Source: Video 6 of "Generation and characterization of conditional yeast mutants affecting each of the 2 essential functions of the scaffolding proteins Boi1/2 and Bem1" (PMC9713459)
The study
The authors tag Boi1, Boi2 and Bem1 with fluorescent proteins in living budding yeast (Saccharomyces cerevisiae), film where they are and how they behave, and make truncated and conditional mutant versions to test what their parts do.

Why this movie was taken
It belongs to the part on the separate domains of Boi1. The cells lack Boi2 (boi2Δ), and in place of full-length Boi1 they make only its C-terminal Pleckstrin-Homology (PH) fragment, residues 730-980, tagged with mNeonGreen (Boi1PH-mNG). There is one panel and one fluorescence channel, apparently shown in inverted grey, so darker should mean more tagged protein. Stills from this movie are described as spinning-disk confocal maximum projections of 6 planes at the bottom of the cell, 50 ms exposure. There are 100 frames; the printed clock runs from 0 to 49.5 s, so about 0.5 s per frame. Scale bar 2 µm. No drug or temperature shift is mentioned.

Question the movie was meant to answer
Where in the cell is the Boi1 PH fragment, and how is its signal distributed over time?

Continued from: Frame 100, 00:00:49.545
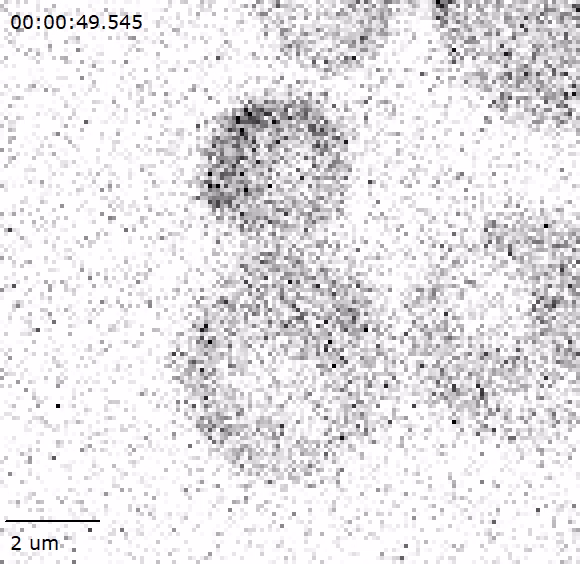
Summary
Growing buds direct secretion to their own cortex. From other work, Boi1 and Boi2 help this exocytosis there, and Boi1's PH region binds acidic lipids and Cdc42-GTP. In this boi2Δ cell, which makes only the PH fragment, Boi1PH-mNG is enriched on the bud cortex from 0 to 49.5 s, while the mother holds diffuse protein around a pale, probable vacuole. The pattern on the bud changes slowly. For the first 17 s the fragment sits in a compact mid-flank patch; a second patch builds on the opposite shoulder, peaks at about 12–15.5 s and is lost by 17 s. From about 17.5 s the enriched zone spreads from the rich flank toward the tip, and it then stays wide. A patch on the opposite flank, nearer the neck, is clear at about 22.5–26 s. The tip is richest at 36.5–37.5 s, and the opposite shoulder fills again at about 40–43.5 s. The neck-side rim stays poor. These changes outlast the flicker, whereas half-second changes, including dips in rim contrast around 21 and 39.5 s, do not stand out from it. From about 40 s a pale region, probably the bud's vacuole, appears in the bud. All cells lose about 30% of their signal over the movie, as bleaching would cause. Bud size and shape do not visibly change in these 50 s.

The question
The movie answers this largely. The fragment is enriched on the bud cortex and diffuse in the mother, with no neck band and no mother patch. Over time it remains cortical but redistributes over several seconds, from one compact flank patch to a broad arc including the tip. The movie cannot show what holds the fragment there, whether a change comes from exchange with the cytosol or diffusion along the membrane, or whether exocytosis is supported. It follows one complete cell, without a full-length Boi1 comparison or a membrane marker, and the projection probably covers only the cell's lower planes.

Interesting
The enriched zone spreads by about a micrometre toward the tip within two to three seconds around 18 s, and the bud then holds roughly a tenth more fragment, after correction for bleaching, while the mother's amount is unchanged. I am confident of the spread, less sure of the gain, which a slight tilt could mimic. FRAP and full-depth imaging with a uniform membrane marker would separate exchange, lateral diffusion and tilt.

Patches on the opposite side form and thin over several seconds, and the densest place moves neckward between about 15 and 25 s. This could be drift along the membrane or successive local binding, perhaps following Cdc42-GTP. I am fairly sure of the patches, unsure of the drift. A Cdc42-GTP reporter and an exocyst marker would test it.

A neighbouring cell, cut off by the frame, keeps a small dense spot at its edge through nearly the whole movie. This could be a cortical polarity site or a bud-neck structure, which the imaged neck lacks, and might indicate cell-cycle-dependent binding. I am sure it persists, but unsure what it is. A wider field with septin and Cdc42 markers, followed through division, would identify it.

